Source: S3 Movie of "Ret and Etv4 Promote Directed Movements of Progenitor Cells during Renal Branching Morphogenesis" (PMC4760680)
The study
The authors use Mosaic Analysis with Double Markers (MADM) in mouse fetal kidneys to make rare, differently coloured wild-type and mutant sister cells in the branching ureteric bud (UB) epithelium, and test what the receptor Ret and the transcription factor Etv4 do in UB tip cells.

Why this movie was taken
It follows six Ret-MADM clones arising in UB tips (Fig 2A-2F). E12.0-E13.0 kidneys, otherwise Ret+/-, were explanted, cultured and imaged by epifluorescence every 20-30 min. The whole UB is weakly green from Hoxb7/CreGFP. Bright green (GFP) and red (Tomato) cells are the sister lineages, one Ret+/+ and the other Ret-/-; which colour is which differs between clips and is printed at the top (2A: Ret+/+ red; 2F: Ret+/+ green). Yellow cells are double-labelled and Ret+/-. Coloured dots may have been added to mark cells. The clips appear to run one after another, each labelled with its panel; the printed clock (hours) should restart in each, 0 h being when the clone was first detected. No scale is given for the movie.

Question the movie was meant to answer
Where do the Ret+/+ and Ret-/- cells of each clone go, relative to the UB tips, as the UB grows and branches?

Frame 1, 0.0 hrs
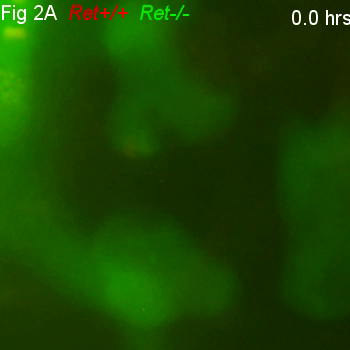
The ureteric bud is an epithelial tree growing into metanephric mesenchyme, which is unlabelled and lies in the dark gaps between branches. In normal kidneys the mesenchyme secretes GDNF, which activates Ret and its co-receptor GFRα1 on tip cells and maintains Etv4 and Etv5 expression. Tips proliferate, swell into ampullae and split, and some of their progeny are left behind to build the trunks. Here Cre, expressed throughout the bud, occasionally recombines homologous chromosomes in a dividing Ret+/- cell. The two daughters then inherit opposite genotypes, Ret+/+ marked by Tomato and Ret-/- by GFP, so sisters born in the same place compete within a Ret+/- epithelium.

The weak Hoxb7/CreGFP signal shows several branches, and the upper one has already forked into two short, rounded tips. At the distal end of one of these, a faint Tomato patch lies directly beside a slightly brighter GFP patch. This is probably the newborn clone, with its fluorescent proteins still accumulating, and both genotypes start at essentially the same position in the tip. Cell number cannot be resolved in this blurred epifluorescence. The speckled, double-labelled signal in the bright neighbouring branch probably comes from Ret+/- cells. Any later separation of the sisters would point to a difference in Ret function rather than in starting place.

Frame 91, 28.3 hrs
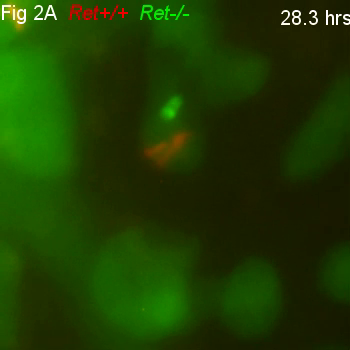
The two sister lineages have sorted along the branch axis: the Ret+/+ cells keep a distal position, while the Ret-/- cells fall behind toward the trunk. They were still side by side at 3.7 h. By 8.3 h GFP already lay mostly proximal to Tomato, and a gap then opened and widened by 28.3 h. Because their order changed early, before the ampulla had enlarged much, the cells probably rearranged within the epithelium. Growth of the tissue between them may have widened the gap later.

Each lineage now appears as several elongated bodies, probably a few cells, so the Ret-/- cells survive and may have divided. Death does not explain their loss from the distal end. Brighter reporters mainly reflect protein accumulation. In earlier chimeras, Ret-null cells were also excluded from UB tips. Here, stronger GDNF response probably lets Ret+/+ cells hold or gain distal sites, but one clone cannot separate active distal movement from passive mutant lag.

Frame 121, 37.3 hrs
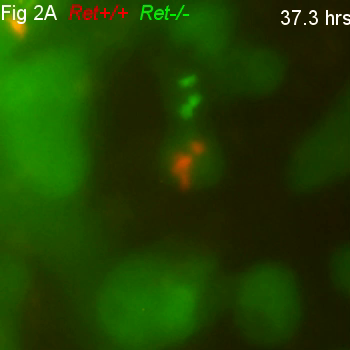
The ureteric bud tip moves forward and carries the Ret+/+ cells with it, while the Ret-/- cells are left in the narrower trunk forming behind it. The Ret-/- cells stay roughly level with the nearby branch point as the Tomato-bearing ampulla advances, and the gap between the sisters about doubles in these nine hours, faster than at any earlier stage. This looks like passive lag: trunk elongation increases a separation that earlier rearrangement began. It does not require the mutant cells to crawl backward.

The Ret-/- cells also spread along the trunk. Their touching bodies part by 30.3 h, and the more distal one appears double at 37.3 h, suggesting a recent division, though two overlapping cells could be coming apart. The Ret+/+ cells change shape repeatedly, become compact at 30.3 h and form a larger, branched group by 35 h. They are probably proliferating and shifting within the ampulla, where GDNF should sustain Ret signalling, but blur prevents a reliable cell count.

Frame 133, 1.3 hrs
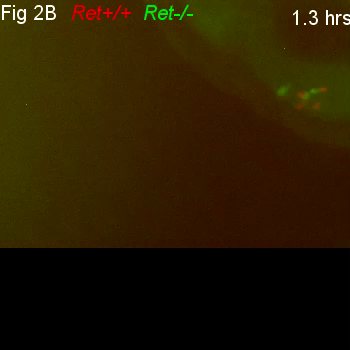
A second clone, in another kidney, now repeats the experiment, with Ret+/+ cells again marked by Tomato and Ret-/- cells by GFP; the first clone's story ended at 37.3 h with its sisters still separated. The new clone lies in bud epithelium near the kidney margin, behind only a thin rim of weakly fluorescent tissue, probably the peripheral mesenchyme that supplies GDNF to bud tips.

At 0 h, two GFP bodies stand out beside barely detectable Tomato. By 1.3 h several small Tomato bodies surround the inner GFP group, while another GFP body lies slightly apart. The lineages are therefore still intermingled. Each genotype already seems to have more than one cell, so the founding recombination probably preceded detection by at least one division. Tomato's emergence over about an hour more likely reflects protein maturation or better focus than new divisions. The tip axis is not yet clear, so neither genotype can be called distal.

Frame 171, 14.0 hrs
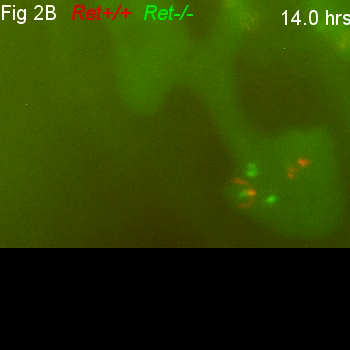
The bud tip swells into a broad ampulla on a lengthening trunk, and this growth breaks the mixed clone into separate groups. The tip axis is now clear. By 5.3 h most Ret-/- cells lie on the trunk side, and by 8 h they line the ampulla's base. At 14 h a Ret-/- pair sits at the trunk junction, while two Ret+/+ groups occupy the ampulla: one well inside it, the other in a small side bulge that may be a new tip forming.

Sorting is less complete than in the first clone. One Ret-/- body remains among the Ret+/+ cells of the bulge, and another lies farther into the ampulla by 12 h. Losing Ret therefore probably biases position without immediately expelling cells from the tip. The two Ret+/+ groups had begun separating by 5.3 h, and ampulla expansion probably pulled them farther apart; cell rearrangement could contribute too. Extra bodies in both lineages suggest division, but overlap and focus changes prevent certainty.

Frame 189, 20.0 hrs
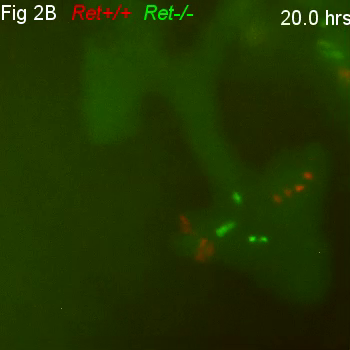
The ampulla is dividing into new tips, and the sisters are being assigned to different parts of the tree. Its rounded outline becomes three lobes by 20 h. Ret+/+ groups occupy two of them: the side bulge, now more clearly a bud, and a corner into which four Tomato bodies extend in a row. The third lobe has no visible clone cells, so the Ret+/- background can form a tip without Ret+/+ cells.

The Ret-/- cells collect in the shared base. The one among the Ret+/+ cells at 14 h lies at their inner edge by about 16 h and outside the group by 17.3 h, probably displaced by neighbour exchange as the bud grew outward. The pair at the trunk junction separates, one remaining there. The deeper body elongates and becomes two between 17.3 and 18.7 h, probably by division, so mutants seem able to proliferate while failing to hold tip positions. Lobe outgrowth now probably adds to the earlier sorting.

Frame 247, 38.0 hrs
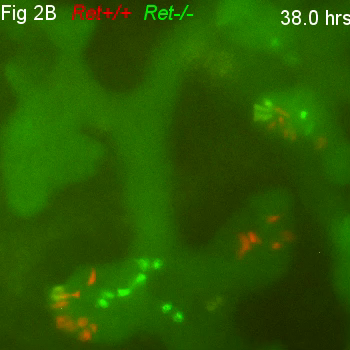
The daughter branches lengthen and carry the Ret+/+ cells outward, so the sisters now belong to different segments of the tree. In the opposite branch, the row of four Tomato bodies becomes about seven between 21.3 and 22.7 h, probably a nearly synchronous round of division, then loosens into a cluster within the tip, though not all at its very end. In the former side bulge, Ret+/+ cells also multiply into a group around the distal rim.

The Ret-/- cells do not die or stop dividing. The trunk-junction body becomes two in the same interval, by 22.7 h, and from about 33 h the central group stretches into a four-body chain running from the junction into the branch behind the Ret+/+ group, probably drawn out by branch elongation. GFP bodies rise from about four or five to eight, so mutants proliferate yet build the shared base and proximal branch.

A double-labelled, presumably Ret+/-, patch emerges at the distal end from about 29 h, so one functional Ret copy seems to permit tip residence, even beside wild-type cells. A separate labelled group in a neighbouring ampulla keeps GFP, Tomato and double-labelled cells together through 38 h, so sorting is not equally fast everywhere.

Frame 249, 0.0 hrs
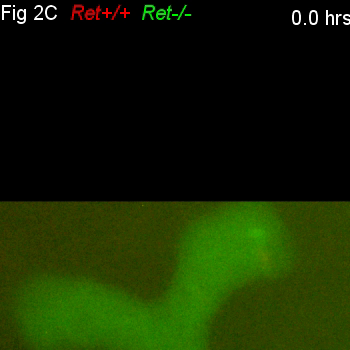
A third clone now begins, in a simpler piece of ureteric bud: one fork with two arms, and Ret+/+ is again marked by Tomato and Ret-/- by GFP. The second clone's record ended at 38 h with its sisters in different segments.

One arm flares into a broad end, probably an ampulla preparing to branch. It runs out of the recorded field, so its full distal outline cannot be seen. Near its visible side margin, a small GFP patch and a fainter Tomato patch lie about a patch width apart. Both genotypes therefore start close together in the swollen end, but which of them is nearer the true tip cannot be judged. The slight gap suggests the sisters have already moved apart a little since the founding division, or that dim parts of the clone are still hidden. Both reporters barely exceed the Hoxb7/CreGFP background, which fits a recent recombination with protein still accumulating, and cell number cannot be judged. If mutants sort out here too, a large difference in starting place is unlikely to be the cause.

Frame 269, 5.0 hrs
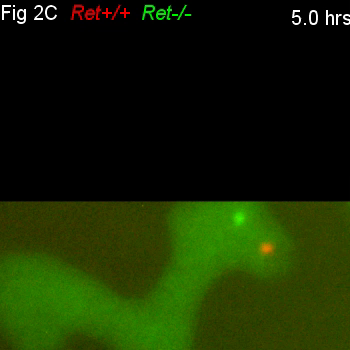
The arm broadens and its visible flank bulges around the Ret+/+ cells, while the sisters move apart within it. The trunk and fork shift while this flank keeps its outer edge in place, so the arm is spreading. The Tomato body stays close to that leading edge; the GFP body is displaced along with the trunk, toward the part of the bud that lies beyond the recorded field. Their spacing grows to well over half again its starting value.

This is an early separation, not an expulsion: Ret-/- cells are still inside the swollen end. Ampulla growth could carry the sisters apart, and stronger GDNF response in Ret+/+ cells might add to it, but these frames cannot separate the two, and with the distal outline cut off neither cell can be called more distal.

Both reporters brighten, consistent with continuing protein accumulation. The Tomato body is elongated until 2.3 h and compact by 3.7 h. That could be cell-shape change or rounding before mitosis, but sharper focus is possible, and no division is visible.

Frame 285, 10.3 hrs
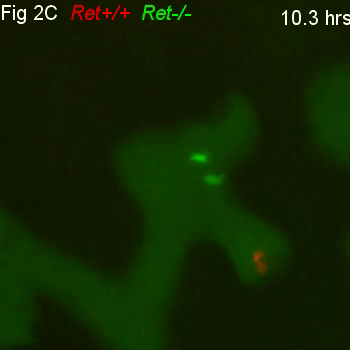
Both lineages divide at nearly the same time, and a distinct branch is then seen carrying only the Ret+/+ cells. The Ret-/- body is two by 5.7 h; the Ret+/+ body, still rounded then, is two by 6.3 h, which supports the earlier hint of mitotic rounding. Newborn sisters share a cell-cycle phase, so the Ret-/- cell's division on schedule argues against slow proliferation as the cause of its lag.

Until 9.0 h the Ret-/- cells lie against the edge of the recorded field, so their distance from their sisters cannot be followed fully. When the whole bud comes into view at 9.7 h, the Ret+/+ pair sits near the end of a distinct branch, and the Ret-/- pair near its base, beside the cleft with another lobe, its two cells now apart. The sister gap is then nearly twice that seen at 9.0 h. Branch outgrowth probably contributes, but the bud's outline changes abruptly in the same step, so re-framing, refocus or an unrecorded interval may account for much of the jump.

Two further lobes extend beyond the Ret-/- cells and hold no labelled clone cells, so Ret+/- epithelium is building those parts of the ampulla.

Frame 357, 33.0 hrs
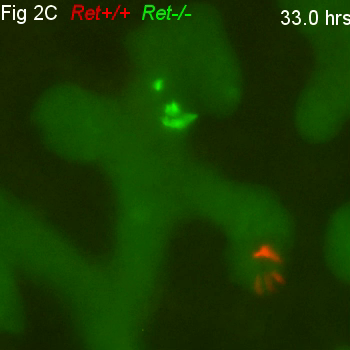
The bud completes its three-way branching, and the sisters end up in different places: Ret+/+ cells in one tip, Ret-/- cells around the junction behind. The two unlabelled lobes grow into rounded tips of their own, and neither takes up Ret-/- cells. Instead, these cells stay at the cleft between the upper lobe and the Ret+/+ branch, one drawn slowly apart from the rest along the upper lobe's base. The sister gap widens by over half, probably because the intervening branch lengthens.

Both Ret-/- cells round up together at 11.0 h and each is a pair by 11.7 h, a nearly synchronous division. The Ret+/+ pair looks three-lobed at 11.7 h, is three bodies by about 16 h and four or five by the end, with several finger-like bodies fanned against the tip's distal edge. Mutant cells are therefore not slower to divide at first, and unequal proliferation cannot explain the sorting. Afterward they remain at about four, perhaps because cells left outside the tip cycle more slowly, though overlap may hide some.

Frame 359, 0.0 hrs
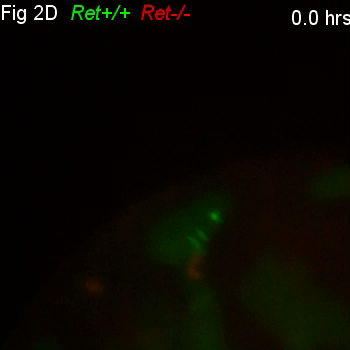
A fourth clone begins in another kidney with the reporters swapped: GFP now marks Ret+/+ cells and Tomato marks Ret-/- cells. If mutants lag again, neither fluorescent protein can be the cause. The third clone's record ended at 33 h with its sisters in different segments.

The bud ends in a broad ampulla just under the kidney margin, on a narrow trunk. Three Ret+/+ bodies lie in a row along its trunk-facing side. Two are slender and parallel, lying across that edge, as expected of columnar epithelial cells seen from the side. The Ret-/- patch sits at the neck, touching the nearest Ret+/+ cell.

The sisters are thus already partly ordered, with at least one division probably preceding detection. Sorting may have begun before the reporters became visible, but a founder born near the neck could give the same arrangement, so this start is less neutral than the third clone's. A separate faint Tomato spot near the margin has no visible bud around it, and its origin is unclear.

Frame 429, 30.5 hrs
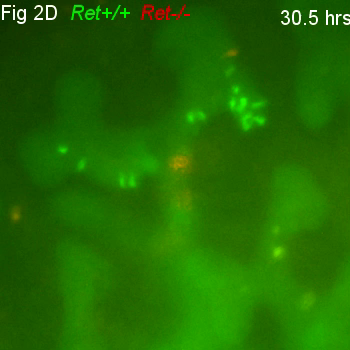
The bud forks twice, and the main Ret-/- group, now marked by Tomato, again stays in the junction and trunk while Ret+/+ cells enter both daughter branches. With the reporters swapped, a fluorescent protein effect is a less likely cause of the lag, although these mutants already began at the neck.

By 8.5 h the widening ampulla has spread the Ret+/+ cells along its trunk-facing edge, with one Ret-/- body touching the nearest of them. The fork at 14.5 h parts them: Ret-/- cells hold the crotch and upper trunk. A third body farther down the trunk, clear by 18.5 h, carries both reporters, so it is more likely a Ret+/- cell than a mutant.

Position also separates the Ret+/+ cells from one another. Those near the right branch's end multiply from about three bodies to eight or more and fill a small side bulge, probably a new tip. The two nearer its base remain about two, and the other branch's go from two to four. Ret therefore seems to favour tip residence without guaranteeing it, and tip cells probably divide faster.

A small Tomato body appears faintly in the upper lobe's wall, distal to the Ret+/+ group, at about 22 h and brightens to 30.5 h. It has little GFP, so it may be a stray mutant or a product of a later recombination.

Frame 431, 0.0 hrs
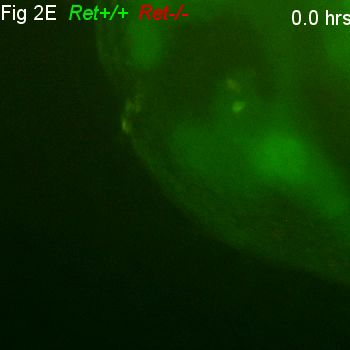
A fifth clone begins in another kidney, with GFP again marking Ret+/+ cells and Tomato marking Ret-/- cells. The fourth clone's record ended at 30.5 h with its mutants still in the junction and trunk.

The weak Hoxb7/CreGFP signal outlines a branch running along inside the kidney margin and giving off dimmer lobes, probably young tips or out-of-focus parts of the ampulla. In the inward-pointing lobe, one compact GFP body, perhaps a single Ret+/+ cell, lies a short distance from a fainter patch nearer the lobe's apparent end. That patch carries mixed signal: it could be a Ret-/- cell whose Tomato is still accumulating over the CreGFP background, or a double-labelled Ret+/- cell. If it is the mutant sister, and if this lobe is a true tip, the Ret-/- cell starts at least as distally as its wild-type sister, so a later lag could not be blamed on starting position.

Mixed-signal specks on the kidney's outer edge lie outside the visible bud and are probably not part of the clone.

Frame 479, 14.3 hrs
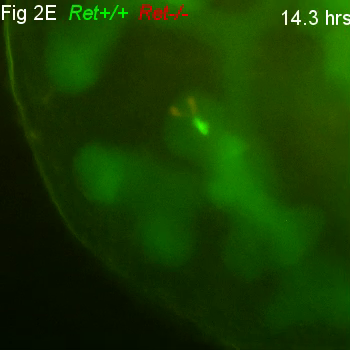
The bud epithelium branches vigorously around the fifth clone, but the sisters have not sorted: after 14 h the Ret-/- cells still sit at the far rim of their lobe. The lobe has rounded into a distinct ampulla joined to the brighter branch, so it is probably a true tip. The mixed patch has turned clearly Tomato-positive, supporting its identity as the mutant sister whose reporter was still accumulating.

Both lineages probably divide between about 6 and 9 h. The Ret+/+ body becomes two-lobed at 6.3 h. At 7.7 h a small, bright Tomato body appears apart from the Ret-/- patch at the rim and lies directly against the Ret+/+ pair; by 9 h it has merged with the patch again, and by about 13 h two slender Ret-/- bodies are distinct. The gap between sisters thus closes by about 8 h instead of widening. Mitotic cells leaving and rejoining the epithelium could do this, as could neighbour exchange or the ampulla turning relative to our view.

Losing Ret thus does not promptly expel cells from a tip. Meanwhile, neighbouring ampullae split into separate tips without clone cells, showing that the Ret+/- epithelium branches well.

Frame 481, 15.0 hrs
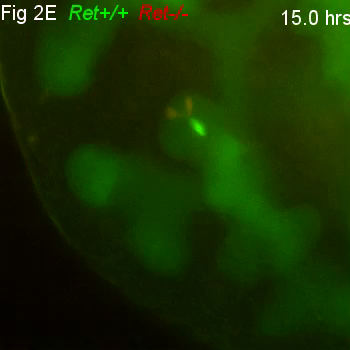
The kidney keeps spreading outward while the fifth clone holds its arrangement, so these 40 minutes bring no sorting. The displacement is graded: the margin moves outward most, the peripheral ampullae less and the clone-bearing ampulla least. That pattern fits expansion or flattening of the explant better than simple drift of the whole field, and it leaves more room between the margin and a mixed-signal speck that barely moves. This speck therefore probably lies in the peripheral tissue just inside the edge, rather than on the edge as I first described.

In the ampulla, the two slender Ret-/- bodies still reach the far rim in a V, with the Ret+/+ body next to their inner ends on the trunk side. Their elongated shapes are consistent with columnar cells spanning the epithelial wall. The Ret+/+ body is now one smooth spindle, which weakens my inference that it had divided, although two overlapping cells would look the same.

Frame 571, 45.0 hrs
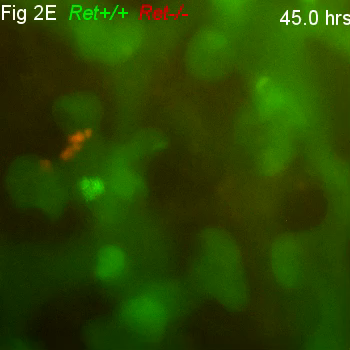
The ampulla forks, and both sister lineages are excluded from the new tips, so here Ret+/+ cells do not claim the distal end. From about 20 h lobes bulge out on either side of the Ret-/- pair, and the far rim those cells occupied becomes the cleft. The mutants line it as a short row by 45 h, with one body at the edge of the larger lobe. The Ret+/+ cells stay at the base near the parent branch, and the gap between sisters reopens, probably as the intervening epithelium grows. Ret+/- neighbours evidently build both tips.

The mutants again end in a cleft, but wild-type Ret alone cannot pull cells into a tip; starting position and the site of lobe outgrowth probably matter too. The Ret+/+ spindle resolves into three bodies by 20.3 h, restoring my inference of division, then stays near three until about 40 h. Ret-/- bodies rise from two to about five, so the mutants are not slower here.

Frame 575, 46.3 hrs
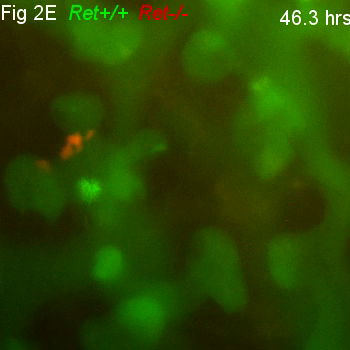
The fifth clone's sorting appears settled: over these 80 minutes both lineages hold their places while the surrounding tips keep growing. The Ret-/- cells still line the cleft between the new lobes, with one body on the larger lobe's cleft-facing edge, and the Ret+/+ group remains at the base. The sister gap barely changes, since the whole group shifts together by a small amount.

Within the mutant row, the end body beside the smaller lobe pulls slightly away from its neighbours, while the middle bodies pack closer. This is probably local shape change or neighbour rearrangement in the epithelium, with no clear division. The Ret+/+ patch is compact and mottled, as several tightly packed cells would look, but they cannot be counted.

The larger lobe's far margin keeps the notched outline it already had, so a further split may be slowly under way. No labelled Ret+/+ cells lie there, so Ret+/- epithelium again seems sufficient to drive tip branching. A GFP-only body is brightening at the end of a short side branch beyond the Ret+/+ group. Nothing links it to this clone, so a later recombination is the likelier source.

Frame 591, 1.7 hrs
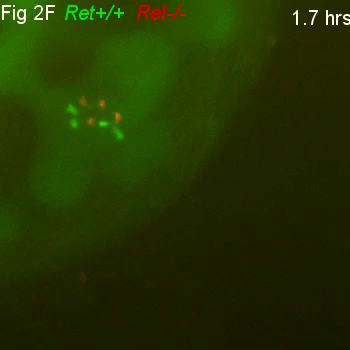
A sixth clone begins, again with GFP marking Ret+/+ and Tomato marking Ret-/- cells, and the sisters start intermingled; the fifth clone's record ended at 46.3 h with its mutants in the cleft. Four separate bodies of each genotype are visible, probably single cells. Equal numbers suggest two rounds of division on each side since recombination, so losing Ret has not yet visibly slowed proliferation.

The clone occupies bud epithelium where two broad lobes meet, inside the kidney margin. Two Ret+/+ cells lie on the inner side and two nearer the margin, with the mutants largely between them, so neither genotype clearly owns the distal side.

Over 1.7 h no cell divides or disappears, but the epithelium is not static: the two upper mutants move apart, the inner Ret+/+ pair draws closer, and the outermost Ret+/+ cell shifts slightly toward the margin. Gaps between labelled sisters imply unlabelled Ret+/- neighbours intervene. In other work, dividing bud cells delaminate into the lumen and reinsert apart, which could explain this early scatter.

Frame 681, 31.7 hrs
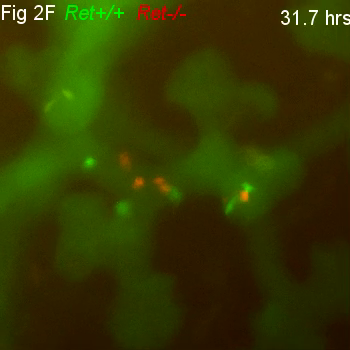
The new branches grow away from where the sixth clone began, leaving most cells of both genotypes in the connecting stem and nodes. The lobes, lacking labelled Ret+/+ cells, lengthen and fork again, so Ret+/- epithelium builds the new tips.

By 6.3 h one mutant lies between two Ret+/+ cells. From 11.7 h the outer Ret+/+ cell and that mutant move off with the expanding upper-right lobe; at 31.7 h their group sits at its branch node. The inner Ret+/+ pair parts by 17 h, one cell shifting to the base of a lower branch. Three mutants stay central, suggesting only a weak genotype bias.

Numbers rise slowly: the outer Ret+/+ cell rounds up at 18.3 h and is two by 19.0 h, and a central mutant becomes two by 23.0 h, both probably by division. Each genotype reaches only about five, consistent with slow cycling away from tips. Probably these cells had already left, or were leaving, the tip domain, where Ret differences matter most; tissue elongation then scattered them. A faint double-labelled patch, presumably Ret+/-, emerges beside the node from about 20 h.

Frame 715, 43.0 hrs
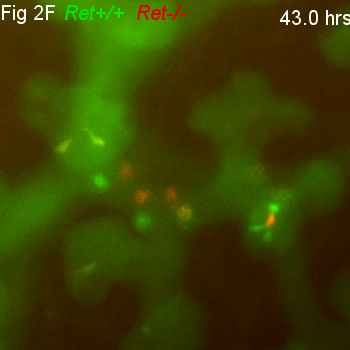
The surrounding branches keep growing while the sixth clone stays behind them. The upper lobe becomes three-lobed and a rounded bud swells out at the right, yet one mutant remains among Ret+/+ cells at the node between them. The connecting stem stretches, widening the distance from the central mutants by roughly a fifth, so elongation still looks like the main force scattering the clone.

In the node, the slender Ret+/+ body resolves into two by 39.7 h, probably by division. The central mutant pair separates over the same period, and one now coincides with a Ret+/+ cell; their mixed signal is probably overlap, since both were separately visible earlier. Counts reach about six Ret+/+ and five Ret-/- cells, again suggesting slow cycling outside the tips.

Two double-labelled, presumably Ret+/- cells move apart as the brighter branch end extends toward the clone, their tapered shapes consistent with columnar epithelium. A faint mixed body also emerges in a lower branch, perhaps another Ret+/- cell or a new recombination.

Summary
The ureteric bud grows by swelling its tips into ampullae and splitting them, leaving some tip descendants behind as trunk. GDNF signalling through Ret is known to sustain the tips. Here, Ret+/+ and Ret-/- sisters arose beside or near each other in a Ret+/- epithelium.

- 2A: The sisters reordered by 8.3 h. Ret+/+ cells then advanced with the tip, while mutants stayed in the trunk; the gap doubled from 28.3 to 37.3 h.
- 2B: An intermingled clone sorted gradually from 5.3 to 20 h. By 38 h Ret+/+ cells occupied two branch tips, and mutants lined the junction and a proximal branch.
- 2C: Once the whole bud came into view at 9.7 h, Ret+/+ cells lay in a separate branch, leaving mutants near the cleft through 33 h.
- 2D: With reporters swapped, mutants began at the neck and mostly stayed in junction and trunk (30.5 h).
- 2E: Neither lineage held the new tips by 45 h.
- 2F: Most cells of both lineages remained in stem and nodes at 43 h.

Early cell rearrangement, then branch elongation, probably separated the sisters. Mutants survived and apparently divided.

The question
The movie answers it partly, though the main trend is clear. In four of six clones (2A-2D), Ret+/+ cells came to occupy tips or daughter branches, while Ret-/- cells mainly ended in trunks, junctions or clefts. The best evidence is 2A at 28.3-37.3 h, 2B at 20-38 h, 2C at 33 h and 2D at 30.5 h.

The rule is not absolute. In 2E mutants began more distally and ended in the cleft, with Ret+/+ cells at the base (45 h); 2F stayed largely mixed (43 h). The reporter swap argues against a fluorescent-protein artefact only weakly: all three clones with Tomato on Ret+/+ cells sorted, but only 2D did with GFP on them, and its mutants began proximally. In the paper's S1 lineage movie, descendants of one tip cell also end in both tip and trunk, so some lag is normal. Ret therefore seems to favour tip residence without guaranteeing it. These frames cannot separate active distal movement of Ret+/+ cells from passive mutant lag.

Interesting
1. Clefts may collect mutants. In 2C and 2E, Ret-/- cells ended at clefts between lobes, and in 2D at the crotch. Low Ret signalling may keep cells out of outgrowing lobes, or the lobes may simply form elsewhere. Confidence is moderate to low. Confocal tracking with an ERK-activity reporter, followed by local GDNF beads, could test this.

2. Position may govern division more than Ret genotype. In 2C two mutants rounded up and divided together at 11.0-11.7 h, and in 2B both lineages divided at about 21-23 h. In 2D, Ret+/+ cells near a branch end multiplied from about three to eight or more, while those near its base stayed at two. Confidence is moderate because blur limits counting. EdU or FUCCI, scored by genotype and position, would test it.

3. Sisters disperse while still in the epithelium. In 2F, labelled cells were separated by 1.7 h, probably with Ret+/- neighbours between them, and in 2E a mutant body appeared apart from its group at 7.7 h. Mitotic delamination and reinsertion (luminal mitosis is reported in bud tips, PMC12710801) or ordinary neighbour exchange could cause this. Confidence in the mechanism is low. Fast three-dimensional imaging with membrane and nuclear markers would distinguish them.

